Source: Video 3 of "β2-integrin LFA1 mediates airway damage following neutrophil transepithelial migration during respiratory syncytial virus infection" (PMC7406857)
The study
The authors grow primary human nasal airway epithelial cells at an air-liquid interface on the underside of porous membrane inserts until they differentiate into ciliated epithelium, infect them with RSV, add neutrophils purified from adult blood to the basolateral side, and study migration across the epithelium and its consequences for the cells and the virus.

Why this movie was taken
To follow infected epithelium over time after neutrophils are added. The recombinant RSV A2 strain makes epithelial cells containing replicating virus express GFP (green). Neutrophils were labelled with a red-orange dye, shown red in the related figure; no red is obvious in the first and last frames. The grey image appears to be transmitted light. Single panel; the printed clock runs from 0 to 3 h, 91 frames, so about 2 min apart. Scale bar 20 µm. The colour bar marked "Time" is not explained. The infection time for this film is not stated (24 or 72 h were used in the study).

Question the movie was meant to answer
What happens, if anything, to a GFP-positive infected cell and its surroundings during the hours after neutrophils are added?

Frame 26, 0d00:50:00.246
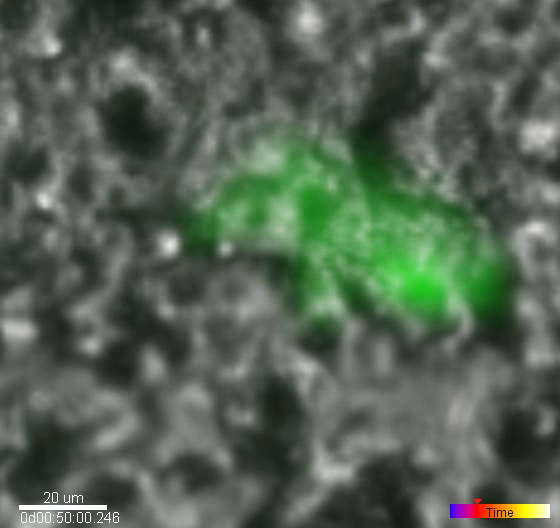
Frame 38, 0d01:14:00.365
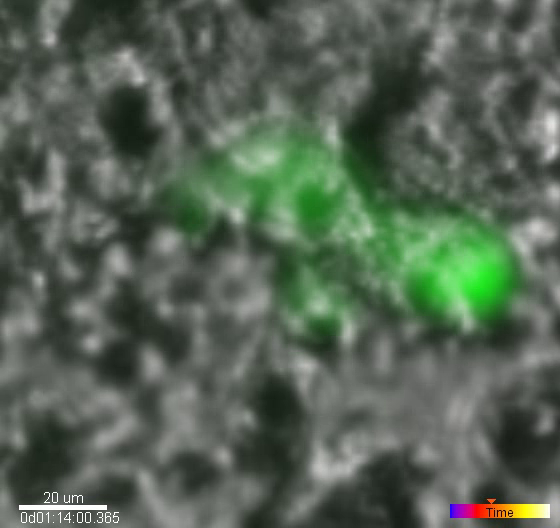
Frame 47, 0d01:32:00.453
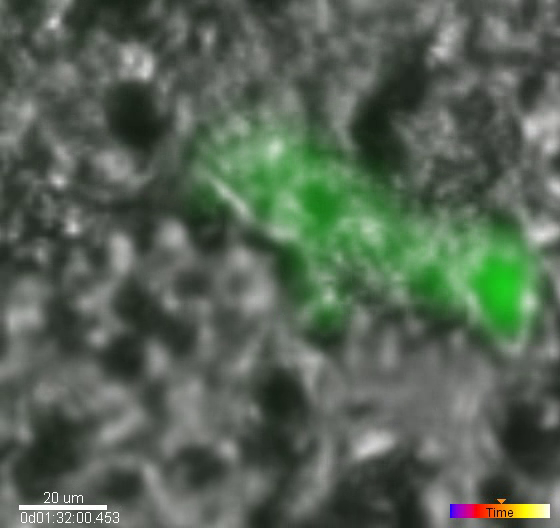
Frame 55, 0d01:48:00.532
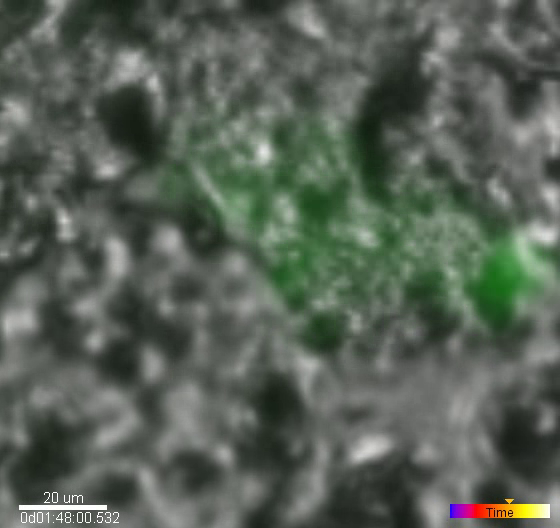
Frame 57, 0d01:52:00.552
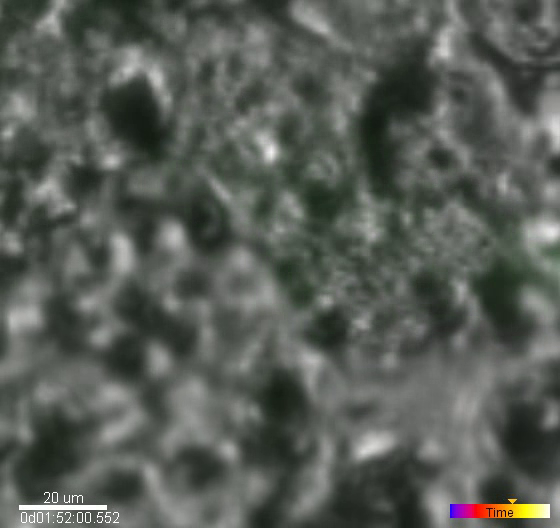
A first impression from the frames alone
The sheet begins to retract before the infected patch loses GFP, then bares ground from the other side afterwards. Seen: a sharp margin withdraws about 10 µm by 50 min and leaves ground that stops changing. After about 2 h 30 min a straight ridge moves toward the former patch from the far side, and similar ground appears behind it. Because retraction starts nearly an hour before GFP loss, it cannot be only a consequence of that death. Inference: loss of matrix or junctional attachment comes first, and tension or loss of anchorage may help kill the patch. Neutrophil proteases, infection itself or culture handling could each loosen the sheet.

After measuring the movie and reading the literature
Infected airway patch pulls back before losing fluorescence
In one film of one virus-infected patch of airway tissue with added neutrophils, most of one edge of the patch pulled back 16-26 µm, finishing about 40 minutes before the patch abruptly lost its fluorescence; a second edge on the other side moved only afterwards, and the cause of either movement was not tested.

What could not be tested comes first. The files hold no death marker, no z-stack, no adhesion marker and no neutrophil-free or mock time-lapse, and only one green patch. Cause and mechanism are therefore untested.

What is seen, in 1 patch of 1 film: on 3 of 4 lines across its lower side, the green edge withdraws 16, 21 and 26 µm, ending by 64-72 min; the fourth line, through the short projection, hardly moves before about 88 min. The ground behind keeps the same blotches, with correlations mostly 0.9-0.99 to frame 65, and most of the area later seen as static arrests between 30 and 60 min. GFP is then lost at 108 min, 26 tiles agreeing to 1.1 min SD, while the background does not drop in step. A ridge on the far side starts near 140 min and travels 26 µm, with ground behind it becoming static. The first reader's observation is confirmed.

Several measurements complicate the story. A gap was already open in frame 1. On one line the green edge advanced for 16 min before withdrawing, so the patch reshaped rather than simply shrank. The edge crept back 3-5 µm before GFP was lost. Total static area is not monotonic, early registration is weak, and the upper-right ground partly matched its final pattern long before the ridge moved. From about 130 min, granular material covers at least 607 µm² of the first cleared ground again, so the late phase is partly a shift of the strip.

The order is shown for this patch; its meaning is not. Adhesion loss is reasonable: the paper measures neutrophil elastase release and fewer gaps with an LFA1 blocker, and cathepsin G loosens MCF-7 cells from their substrate. But the withdrawing edge is the patch's own. A dying infected cell may contract before it leaks, and GFP loss dates leakage, not commitment to death.

Video 2 shows gaps opening by eye, but neither other movie has green signal, so the order is testable in 0 of 2.

The source paper reports gaps, cell loss, LDH release and rounding, and cites this film only for loss of the GFP-positive cell within 50 min, unlike the 108 min here. Passages of four related papers by the same or linked authors give no such sequence. What is left as new is the timing in a single example of a known kind of damage.

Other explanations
1. The patch rounds up as an early step of its own death; GFP loss is the last step. For: the withdrawing edge is the patch's own; it changes shape from the first 20 min; fluorescence excess falls from 50 to 36 units before the abrupt drop. Against: ground at the left border, away from the patch, also becomes static. About 0.35, compatible with the best reading.
2. RSV, culture or handling contraction without neutrophils. For: gap at frame 1; mock gap area is 61.6% at 4 h; methods say many cells dissociate in culture. Against: 70.8% gaps with RSV plus neutrophils, fewer with an LFA1 blocker. About 0.3.
3. Focus or stage drift. For: drift up to about 18 px, low early registration. Against: after registration the border moves relative to fixed marks, and the two sides behave differently. About 0.07.
4. Thin living epithelium over the 'bare' ground. For: transmitted light cannot exclude it; the pattern partly shows through at frame 1. Against: mostly 0.9-0.99 correlation for an hour. About 0.13.
5. Bleaching or display change causes GFP loss. Against: abrupt, uniform, background not in step. Below 0.05.

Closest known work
Nearest: PMC7406857 (source, opened): same gaps, cell loss and rounding after neutrophils on RSV-infected epithelium. Left as new: only the order and timing, in one patch.
PMC11334017 (opened, passages): same group; gaps after migration and a video where a GFP-positive cell disappears, with a mock comparison video; passages read give no margin timing.
PMC7307165 (opened, passages): neutrophils on RSV-infected nasal cultures raise detachment, lower ZO-1, release proteases; no single-patch timing in the passages read.
PMC5928117 (opened, passages): earlier transepithelial assay; detachment and LDH with RSV, more damage with neutrophils.
PMC11137455 (opened, passages): infant v adult neutrophils; nothing on retraction in passages read.
PMC3996324 (opened, passages): purified cathepsin G weakens adherence of MCF-7 tumour cells, which aggregate; makes protease-driven release plausible, in another cell type.
PMC9257086, PMC9578578 (listing only): extrusion of bacterially infected epithelial cells.

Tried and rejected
Raw difference maps were confounded by drift and replaced with registered local correlation. The first registration script failed on a library argument. An automatic margin tracker jumped and did not follow the kymograph; its values are not used. Stillness mapping in Video 2 did not clearly recover gaps visible by eye, so it is neither support nor absence. The green flash at frame 12 is one frame and plays no part. My first draft called the late phase a loss of tension after lysis; the edge creeping back before GFP loss counts against that simple order, so it is now only part of the novel case.

